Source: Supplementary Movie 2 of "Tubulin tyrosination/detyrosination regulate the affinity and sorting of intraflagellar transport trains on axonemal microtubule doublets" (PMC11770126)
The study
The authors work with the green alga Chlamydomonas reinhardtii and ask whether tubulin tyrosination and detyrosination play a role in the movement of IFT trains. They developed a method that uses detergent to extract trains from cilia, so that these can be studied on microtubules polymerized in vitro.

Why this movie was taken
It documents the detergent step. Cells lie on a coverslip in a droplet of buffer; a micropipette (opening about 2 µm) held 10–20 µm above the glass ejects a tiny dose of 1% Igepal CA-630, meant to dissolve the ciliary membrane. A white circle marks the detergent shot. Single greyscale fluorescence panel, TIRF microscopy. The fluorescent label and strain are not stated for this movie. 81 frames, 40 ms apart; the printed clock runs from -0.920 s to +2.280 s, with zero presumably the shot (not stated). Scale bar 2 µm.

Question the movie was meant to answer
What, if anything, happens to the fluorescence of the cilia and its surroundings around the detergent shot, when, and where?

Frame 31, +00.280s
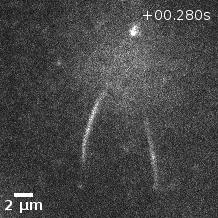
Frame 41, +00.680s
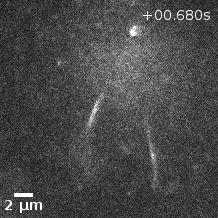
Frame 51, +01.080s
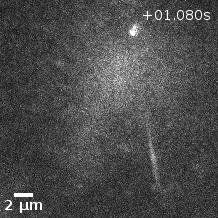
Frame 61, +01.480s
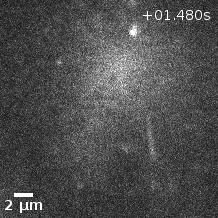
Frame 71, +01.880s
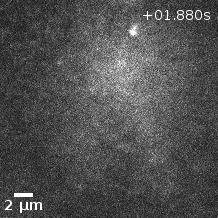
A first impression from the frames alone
The two cilia lose their crisp signal one after the other, each from the tip, about 0.9 s apart. Frames: the brighter cilium shortens from about +0.44 s and is gone by +0.88 s. The fainter one keeps most of its shaft until about +1.32 s and is gone by about +1.68 s. The remaining stump stays crisp in both. Inference: label free to drain along the whole shaft would dim it evenly, so this is a local boundary, either membrane dissolving or a cilium unpeeling. Both cilia lose the tip first although they lie only a few µm apart, so a detergent front alone need not explain it. The free end may be the mechanically or chemically weak point. One cell and no buffer-only control, so the cause is open.

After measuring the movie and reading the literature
Detergent strips both cilia tip-first in one cell
After a puff of detergent, the fluorescent membrane label of one algal cell's two cilia vanishes as a sharp edge running from tip to base at about 17-20 µm per second, the second cilium about 0.9 seconds after the first, but another of the paper's movies does not follow this tip-first order, so it is not shown to be a rule.

Two tests this claim needs cannot be run: shots from different sides, and a buffer-only shot. The one repeat that could be measured came out mixed. With that said, the observation itself is sound.

In Supplementary Movie 2 both cilia of one Chlamydomonas cell (2 of 2) lose their crisp fluorescence from the tip. Kymographs show a sharp edge in each. On the left it runs from +0.44 s at 7.5 µm to +0.80 s at the base; on the right from +1.32 s at 7.3 µm to +1.72 s at 1.3 µm. Speeds are about 17 and 20 µm/s and the lag is 0.88 s. The stump keeps its mean brightness until the edge arrives, which argues against bleaching or drainage along the whole shaft.

The paper already shows this cell. Fig. S6D labels it "Membrane", plots the kymograph and says the cilium nearer the needle goes first; Fig. S6E plots speeds for 25 flagella, median about 24 µm/s. Unsaid, as far as I found, is that the needle mark sits at the left base, so that both edges run towards it. Rhodamine in Movie 1 needs only 0.16 s to reach about 10-13 µm, so simple outward arrival fits the direction and delay badly. But detergent micelles are slower, the mark may be imprecise, and dose may still decide which cilium starts.

Does tip-first loss hold elsewhere? In Movie 10, where outward-running trains mark the tip, IFT46 signal falls there first (0.05-0.08 s), then almost together along most of the shaft (0.13-0.18 s). In Movie 11 it does not hold: signal near the base falls at 0.24 s, the tip at about 0.4 s, and part of the shaft between only at 0.8-1.2 s. So the tip precedes the near-base signal in 3 of 4 cilia of known polarity, and a clean tip-to-base edge appears in 2 of 4, both from one cell. In Movie 5 the membrane protein FMG1b is lost from an end along 5 of 5 chosen paths, unevenly, with polarity unknown.

Dissolution or peeling? Dotted remnants stay in place in Movie 5, and trains stay in focus in Movie 10, favouring dissolution (about 65%). Against it, the haze here stays put, does not clear and carries more light than the line it replaced, and axoneme-labelled cilia in Movie 6 do leave the surface. The movie carries no axoneme marker, so peeling may contribute.

What is seen: two sequential tip-to-base edges in one cell. What is untested: the cause, the role of the needle, and whether the tip is weak. Searches of titles and openings found no earlier report of tip-first demembranation.

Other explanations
1. Peeling from the glass and defocus, alone or mixed with dissolution (about 22%). For: stationary haze that does not clear; no crisp remnant; RSP3 cilia do leave the surface after a shot. Against: haze exceeds the original line; some RSP3 cilia lose the near part first and the tip last; remnants stay in focus in Movies 5 and 10. No axoneme marker in this movie, so not excluded.
2. Detergent front sweeping outward from the needle as the cause of the direction (about 10%; this concerns direction and overlaps with dissolution). Against: the edge runs towards the mark in 2 of 2 cilia, and the left tip (about 7.7 µm from the mark) goes 1.2 s before the right base (about 4.4 µm). It may still decide which cilium goes first, the paper's claim. If the mark is misplaced this rival revives.
3. Returning or drawn-back flow (about 5%). Untested.
4. Bleaching, focus drift or display scaling (<3%). Against: two separate sharp edges, fixed spots steady.
5. Label draining through the base (<2%). Against: stump does not dim evenly.

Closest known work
Nearest, opened: PMC11770126, the source paper, Fig. S6D-E: same cell, same event, same sequence and comparable speeds. Left over as new is only a remark: the edge runs tip to base and towards the needle mark in 2 of 2 cilia of one cell.
PMC2781011 (opened by passages): boar sperm membranes dissolved by several detergents, differing patterns over head and tail; the passages read give no travelling edge along a flagellum.
PMC6733941 (search opening only): real-time solubilisation steps of small vesicles; no cilium.
PMC3554728 (search opening only): Chlamydomonas flagella shed vesicles from their tips; no detergent in the opening.
Six searches showed no title or opening describing tip-first demembranation; full texts were not searched.

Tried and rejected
Movie 11 as support for tip-first loss: first accepted by eye, rejected after measurement, since signal near the base falls at 0.24 s, the tip at about 0.4 s and the shaft at y 29-39 at 0.8-1.2 s; bright trains make segments between y 49 and 99 untimeable, and overlays (scale bar, arrows) may affect some. Distance from the needle in Movie 5: needle site and cell bodies not identifiable. Membrane pushed into the stump: mean pre-edge signal does not rise. Diffusion against defocus by haze width: sigma 0.95 rising to 1.2-1.9 µm, then scatter; inconclusive. A linear fit of all right-cilium points gave a wrong-sign, meaningless speed because one dim basal point misfitted; the half-loss table and inverse fit are used. Single-chosen paths in Movie 5 use a saturated display, so speeds are crude.

